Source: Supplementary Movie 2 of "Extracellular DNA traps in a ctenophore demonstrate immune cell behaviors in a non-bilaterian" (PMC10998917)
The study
The authors mechanically dissociate whole adult comb jellies (the ctenophore Mnemiopsis leidyi) into single cells, keep the cells in filtered seawater with antibiotics, and examine their form and behaviour, alone and after exposure to microbes or drugs, to ask whether this animal has immune-like cells. Oyster hemocytes are studied for comparison.

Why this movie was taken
It is part of the basic description of the isolated cell types. It is a single-panel, grey-scale DIC (transmitted light) time-lapse of one isolated cell of the type the authors call stellate, meaning a cell with long pseudopodia (also called processes). There is no fluorescent marker, so grey levels show relief and not a molecule. No microbe or drug treatment is stated for this movie. There are 301 frames; the printed clock runs from 00.00000 to 05:00.0023, with no unit printed, read here as minutes:seconds (about 1 s per frame). Scale bar 20 µm.

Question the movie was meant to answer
What do the shape, the processes and the position of a single isolated stellate cell do over time, if anything?

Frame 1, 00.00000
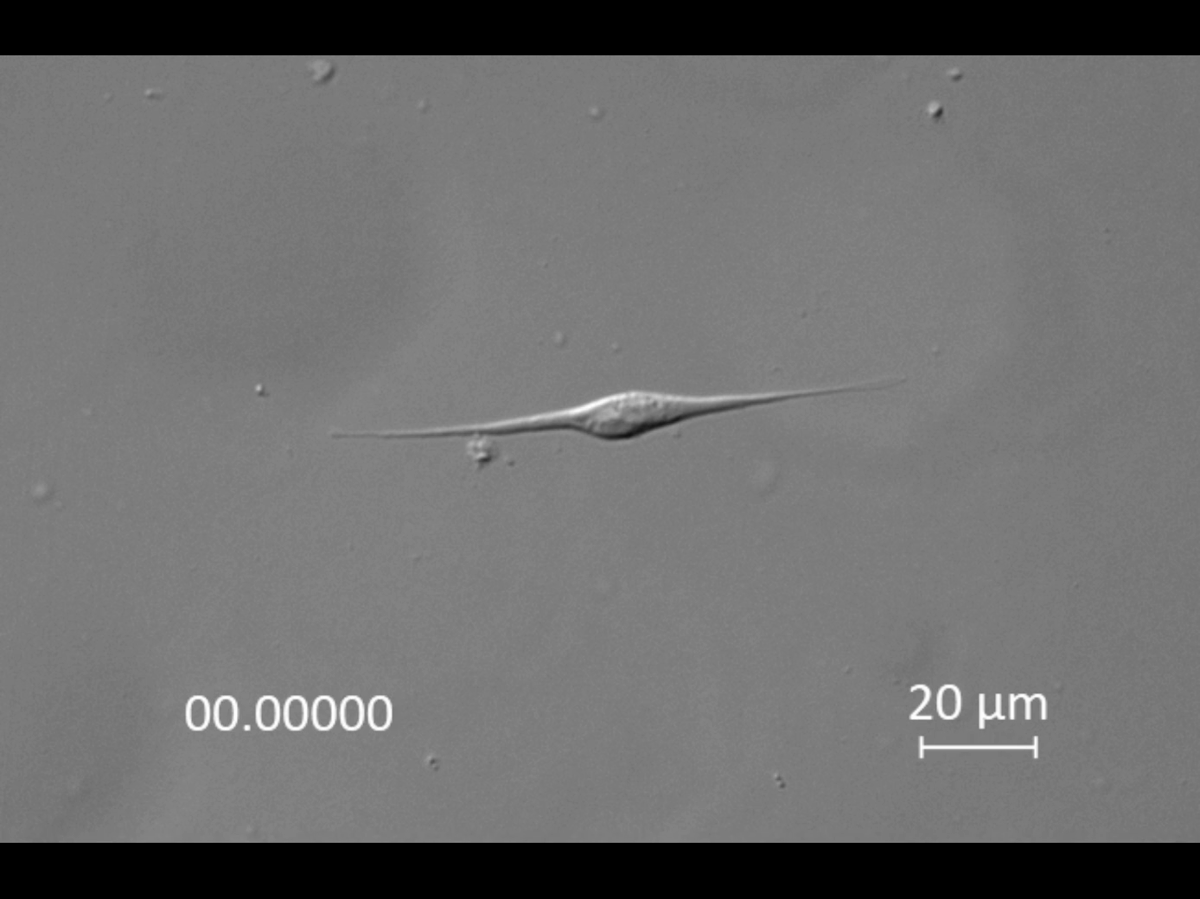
This is a single stellate cell from a dissociated *Mnemiopsis*, cut off from its neighbours and from the jelly-like mesoglea that fills much of a ctenophore's body. Its parts are a cell body, which should hold the nucleus and most organelles, and long pseudopodia. In other animal cells, actin filaments push such extensions out, microtubules often stiffen long ones, myosin pulls them back, and adhesion to the substrate lets them bear tension. Whether this cell uses the same machinery cannot be read from unlabelled DIC, which shows only relief. With no microbe or drug stated, the movie probes baseline behaviour: whether the cell holds its form, explores with its processes, or crawls, as an immune-like cell might.

At the start the cell is extended and bipolar, with just two opposed processes despite the name "stellate". Each runs about 40 µm, tapering from a thick base to a fine, unbranched tip, so the cell spans roughly 100 µm around a granular body about 20 µm long. The nearly straight arms suggest tension between attached ends or a stiff internal skeleton. The smooth outline, without blebs, suggests an intact cell. Neither end spreads into a broad lamella, so no leading edge is evident. A small granular clump lies beside one process; contact or capture cannot be judged yet.

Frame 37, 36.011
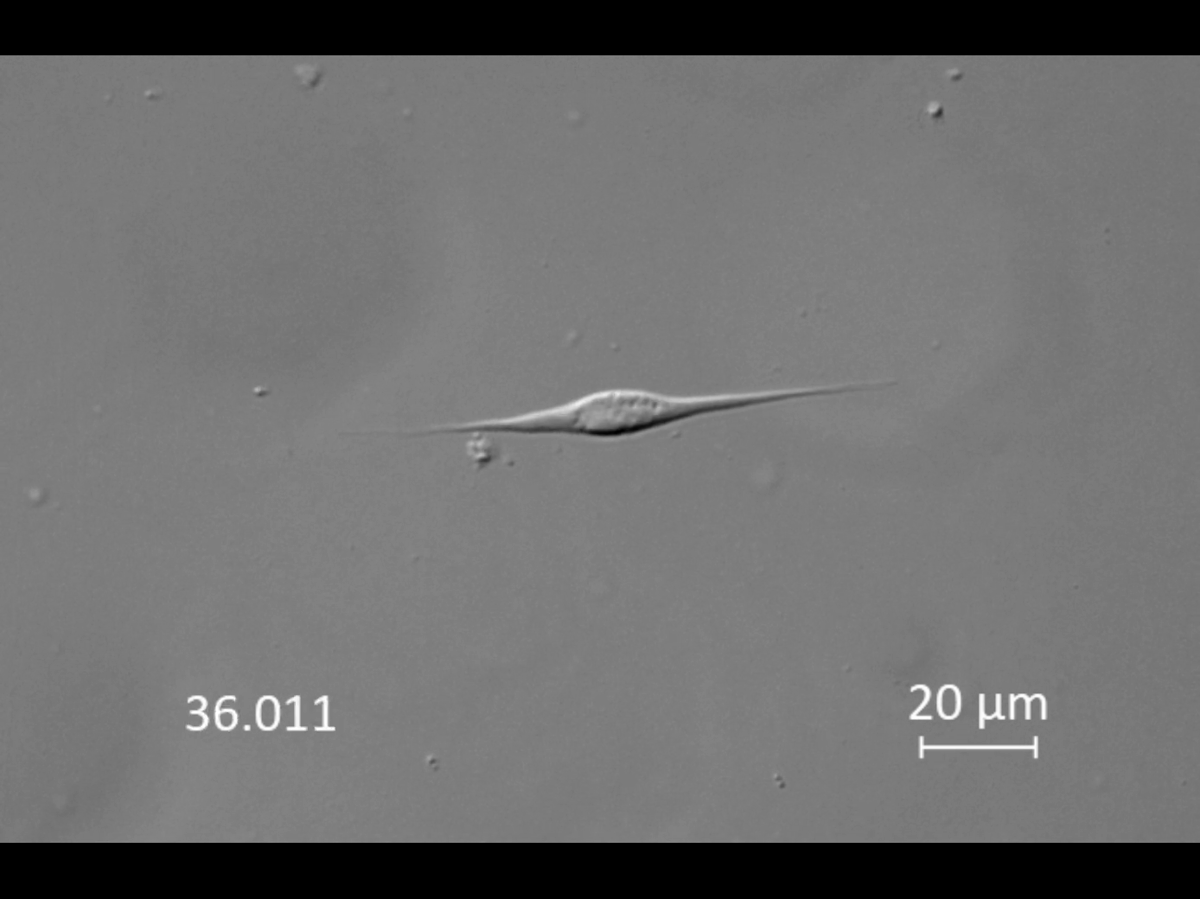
The cell is drawing cytoplasm out of the far part of one process, on the side with the granular clump. The thicker part of that arm shortens by roughly 15–18 µm within the first 15 seconds and then holds. A faint, straight thread remains, its visible end still close to the original tip. This resembles the retraction fibres that other animal cells leave between adhesion points, so the tip is probably still anchored. The tip lifting slightly out of focus could also explain some of the fading.

A withdrawal slightly above 1 µm/s suggests contraction or pressure-driven cytoplasmic flow, perhaps with actin disassembly, though DIC cannot show which. The abrupt stop suggests that the cell drains this arm in one episode rather than continuously. The near part of the arm thickens and the cell body shifts only 1–2 µm toward it, with its granules rearranged. The opposite process changes little, so each arm may be controlled separately. The clump stays put while the arm thins past it, giving no sign of capture.

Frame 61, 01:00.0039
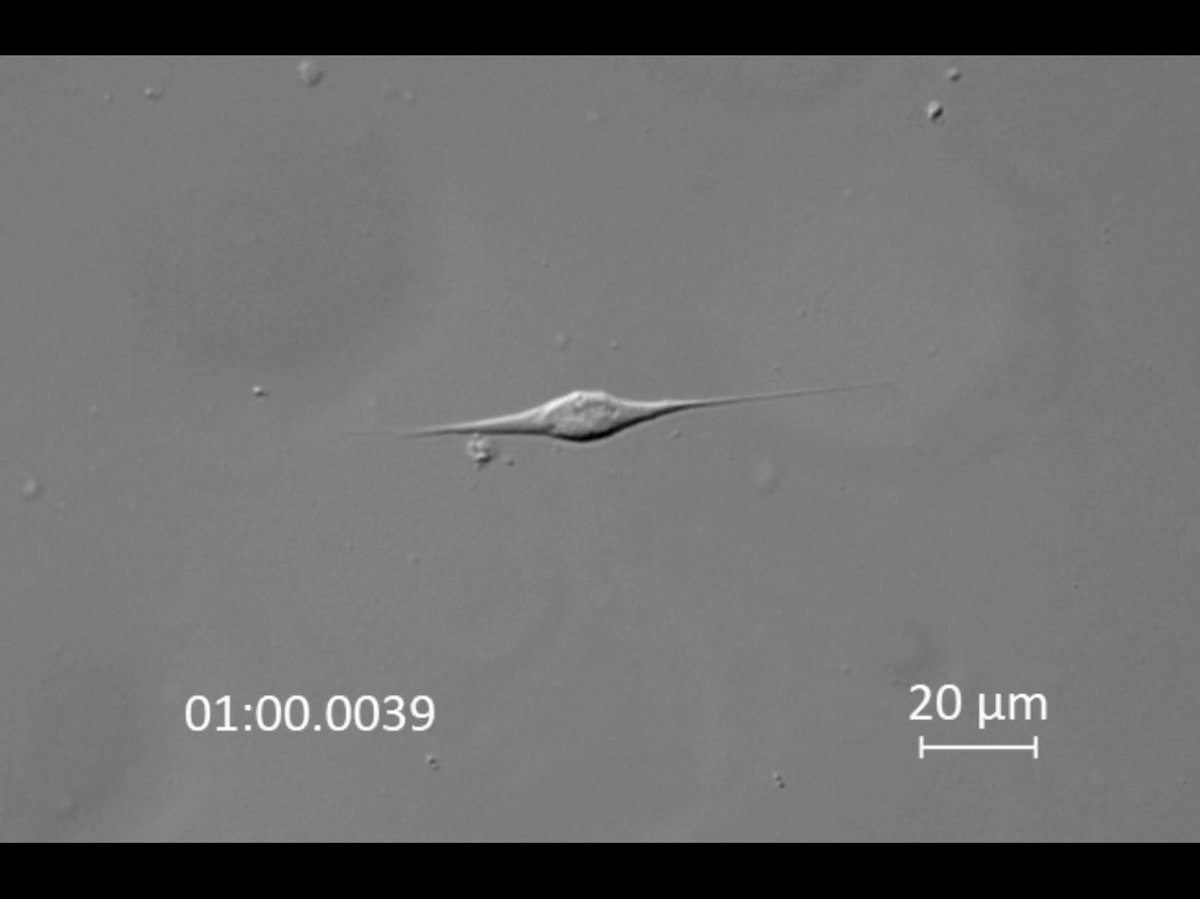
The cell is now hauling its body along its own processes, toward the arm that withdrew cytoplasm earlier. The body barely moves until about 52 s, then slides roughly 5 µm in 8 s, fastest at the end (approaching 1 µm/s). The neighbouring clump and both process tips stay nearly fixed, so this is neither drift nor, so far, crawling. It supports the earlier idea that the tips are anchored.

As the body leaves, the opposite arm lengthens and drains, its outer part thinning to a thread. The arm ahead shortens but stays thick and, if anything, refills slightly. The body becomes shorter and more angular, and its granules rearrange. The two arms are thus mechanically coupled, less independent than I suggested.

A plausible cause is uneven tension: contraction on one side, or yielding on the other, pulls the body once its own adhesion gives way, which would fit the delayed, accelerating start. Pressure-driven cytoplasmic flow or motor-driven transport could also contribute. The body passes nearer the clump without visibly engaging it.

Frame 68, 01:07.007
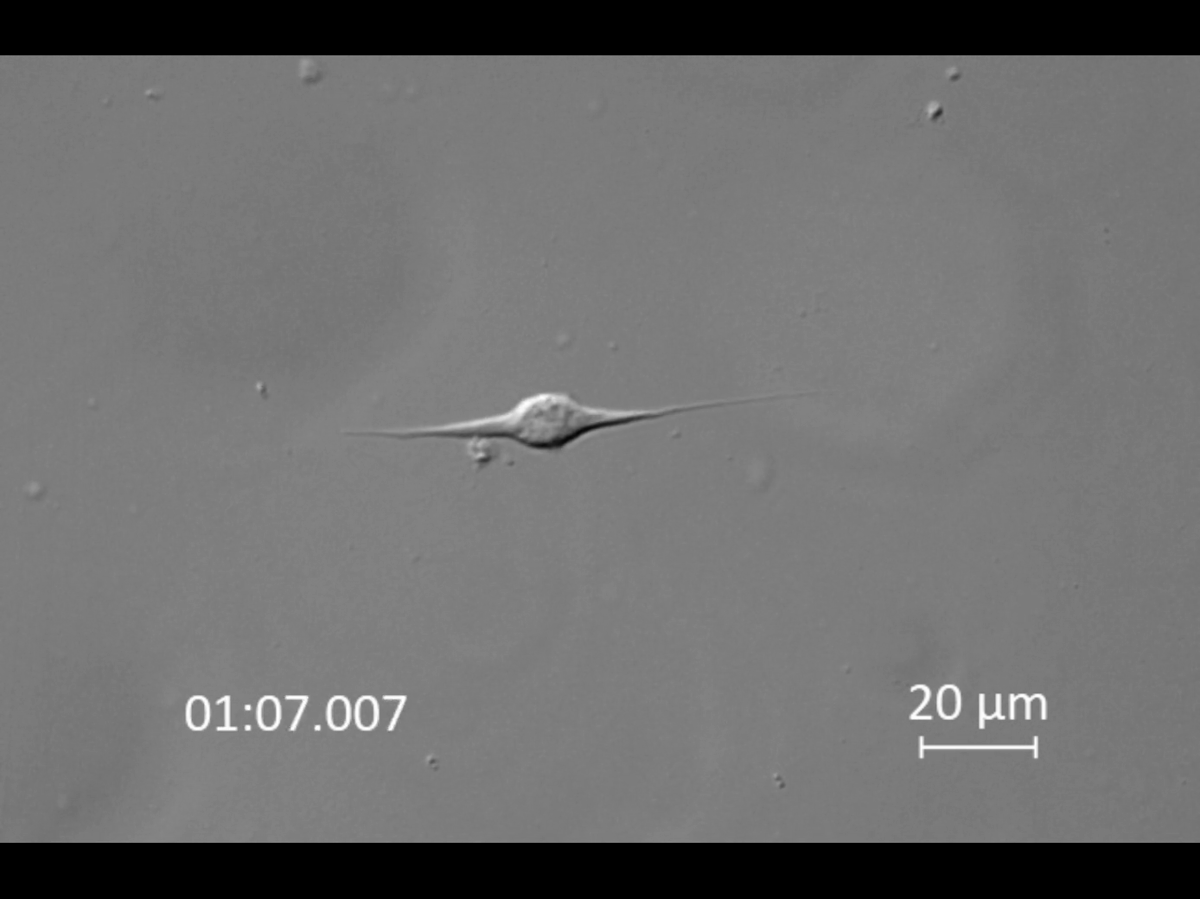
The cell has begun to pull in its rear: the trailing arm's visible tip moves about 12 µm toward the body, while the body slides another 6 µm or so at a fairly steady 0.8–0.9 µm/s. The tip approaches over several seconds rather than snapping back, so its adhesion is probably slipping or peeling gradually; fading of a very thin end could exaggerate the distance. The trailing tip therefore no longer looks firmly anchored, as I suggested earlier. The arm shortens by only several micrometres and stays straight, so it is probably still under some tension.

Ahead, the faint thread becomes a distinct process again out to its old tip, which does not advance. Cytoplasm has probably flowed back in along the anchored thread, perhaps squeezed forward by rear contraction, and the body becomes slightly rounder. A held front and a retracting rear make half a crawling step; a new forward extension would complete it. The clump stays in place, without visible engulfment.

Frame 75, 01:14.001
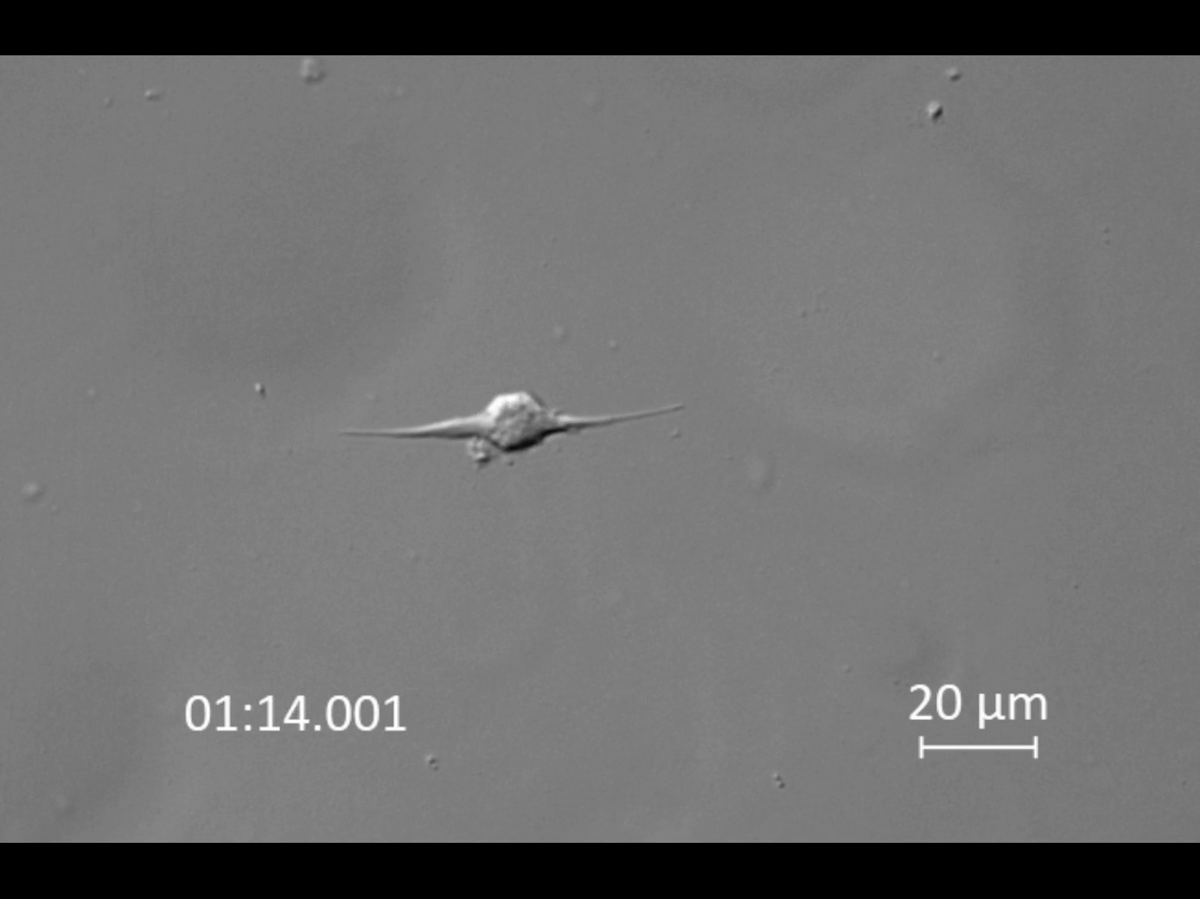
The cell has now largely freed its rear. The trailing tip moves about 24 µm toward the body in 7 s, and roughly 8 µm of this comes in a single second, around 01:08–01:09, before slowing to under 2 µm/s. A burst followed by decay fits loss of the last firm adhesion and viscoelastic recoil of a stretched process, so the gradual peeling I proposed earlier probably ended in a release; fading of the thin end could exaggerate the jump. The shortened arm stays straight rather than buckling, with a more distinct tip. Small bumps appear at its base, perhaps surplus membrane or cortex that shortening has bunched up.

The body slides on another 5 µm at its previous pace, without lurching when the rear recoils. Forward pull against drag or remaining body adhesion therefore probably sets its speed, more than rear tension. The front tip still holds and does not advance, so the leading arm simply shortens. The body now reaches the clump's edge, but shows no clear engulfment.

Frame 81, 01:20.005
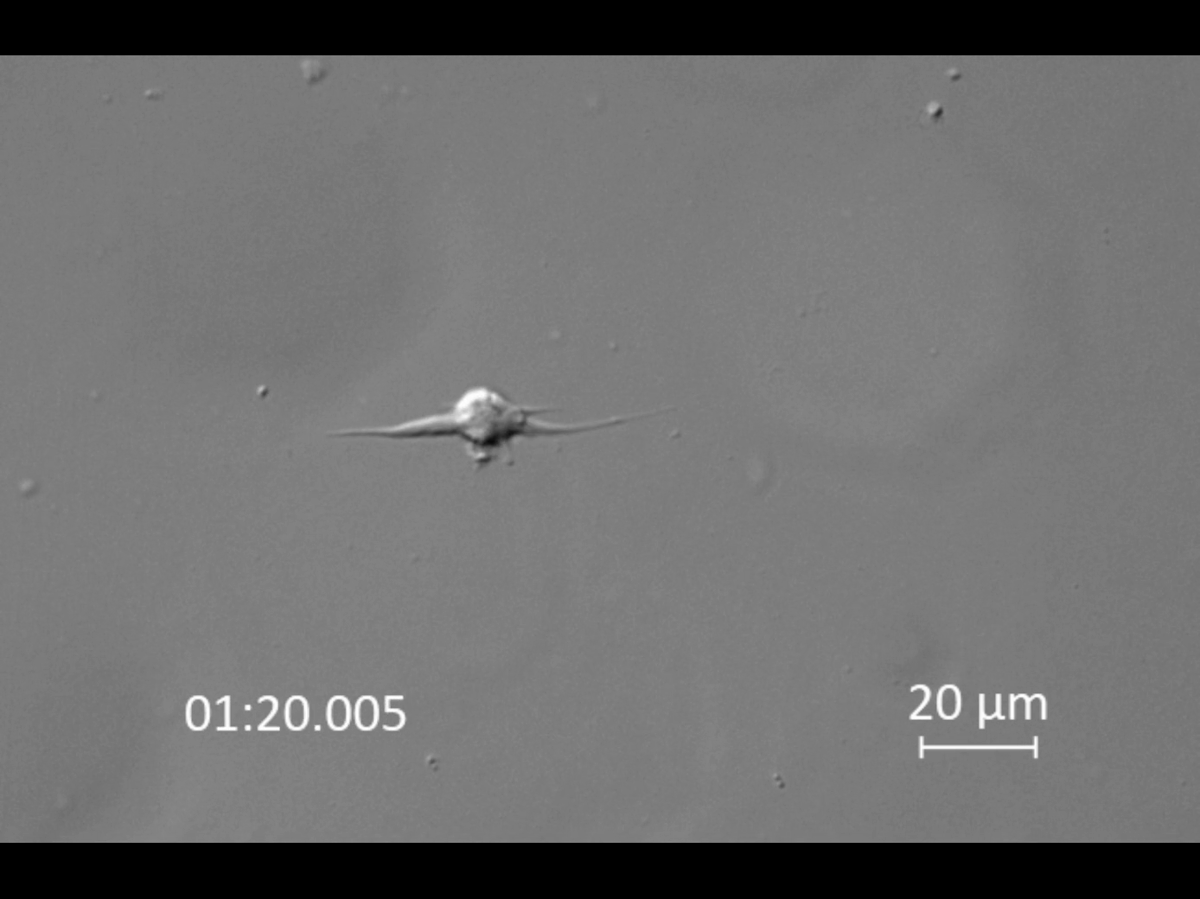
The cell keeps hauling itself forward, but its rear is still attached. The body slides another 5–6 µm in 6 s, again about 0.9 µm/s, while the trailing tip stays almost where its recoil ended. The trailing arm therefore stretches again, and its outer part fades to a thin, slightly curved thread as it loses cytoplasm. My earlier "largely freed its rear" was too strong: the tip has probably caught on a new adhesion or a residual one.

A second, finer process now trails beside the main one, about 6–7 µm long, from the region of the basal bumps. Its far end lies close to where those bumps were, so it was probably drawn out from a stuck patch as the body left, like a retraction fibre, rather than extended by growth. This makes surplus membrane a less likely explanation for the bumps.

Ahead, the arm shortens as the body approaches its nearly fixed tip; a possible advance of about 2 µm appears only at the end and needs confirming. The rounded body passes alongside the clump without visible uptake.

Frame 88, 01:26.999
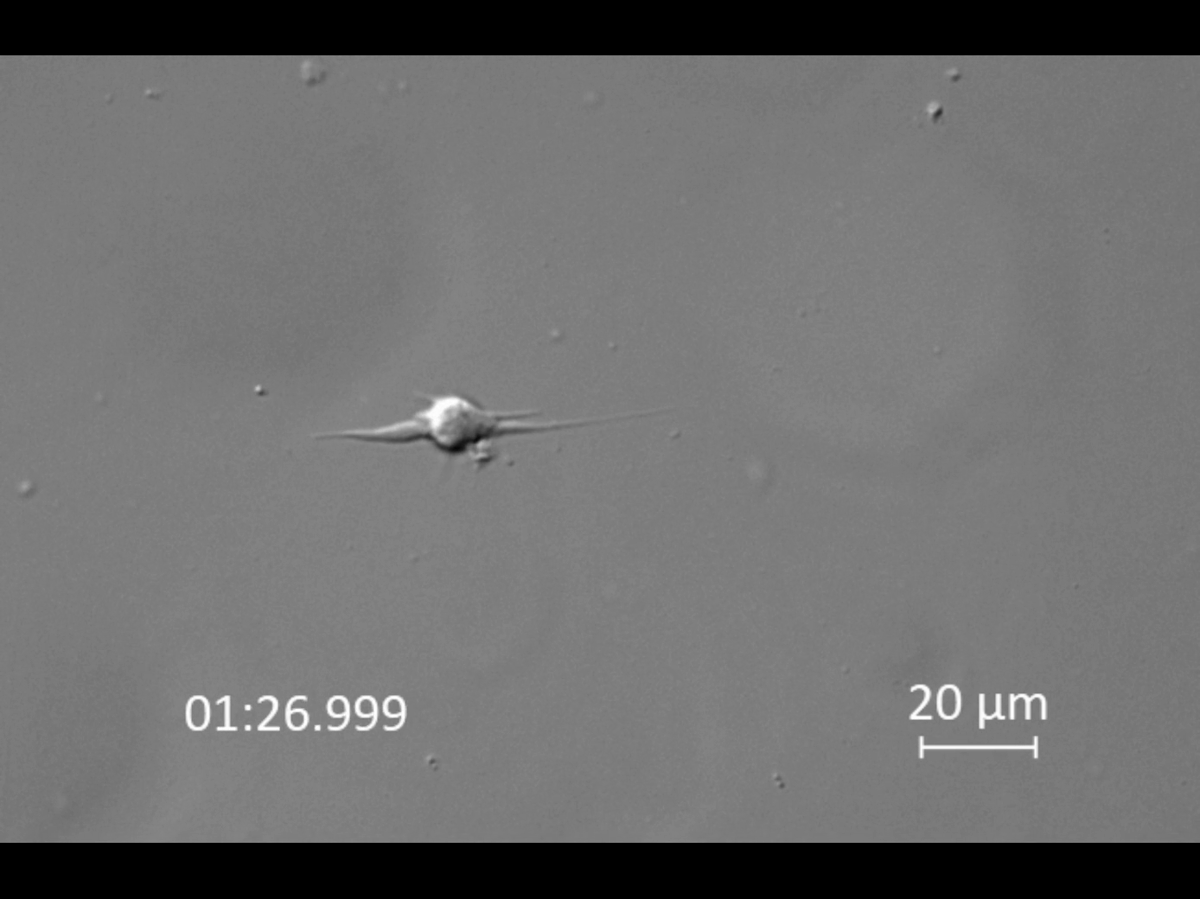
The cell is now completing a crawling step: its front tip advances about 2.5 µm, mostly in the first 5 s, confirming the tentative advance I noted. The body slides roughly 5 µm, slowing over the last 2 s. Because the body still gains on the tip, the leading arm shortens, and its middle swells, probably with cytoplasm arriving faster than the tip extends. Tip growth could reflect actin assembly, pressure-driven flow or both.

The main trailing tip holds, and its curved thread stretches and straightens, as expected if it is under rising tension. That load may help slow the body. The far end of the finer trailing process creeps forward about 3 µm, so if it is a retraction fibre, its attachment is slipping.

Short, fine spikes appear on the body's flanks late in the interval. They may be exploratory, filopodium-like extensions or threads drawn from small adhesions. The clump stays put as the body moves past, making engulfment unlikely.

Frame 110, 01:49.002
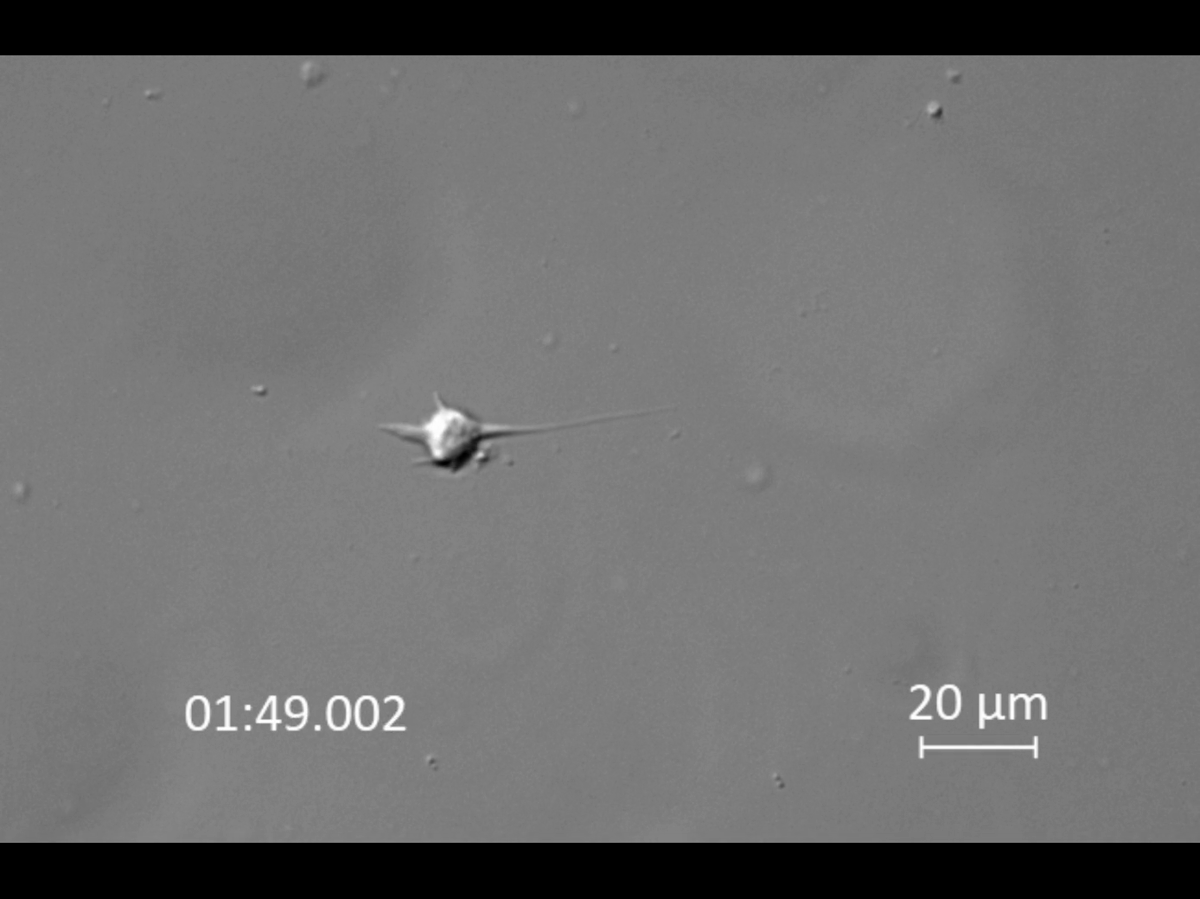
The cell has stalled and is giving up its front. The leading tip barely moves for about 4 s, then draws back roughly 11 µm, at an uneven 0.3–0.9 µm/s and without a snap. That suggests active withdrawal or slipping adhesion more than a sudden release. Meanwhile the body creeps forward 2–3 µm until roughly 01:42, then slides back about as far. The trailing thread keeps its far end, so rear tension probably wins once the front loses grip. The "completed crawling step" I described was therefore not consolidated.

At the front flank, a spike grows into a tapered process about 7–9 µm long by 01:38, swings toward the leading arm and is mostly withdrawn by 01:49. The body shifts about 2 µm toward this flank, perhaps pulled by a brief attachment. This supports exploration over passive threads for that spike. Another short spike persists on the opposite flank.

Between 01:31 and 01:33 the finer trailing process shortens, leans across onto the main trailing arm and joins its base. In fibroblasts, neighbouring actin bundles can zip together over several seconds (PMC7296148); whether these two processes fuse or merely lie together cannot be seen. The clump, still beside the body, shows no uptake.

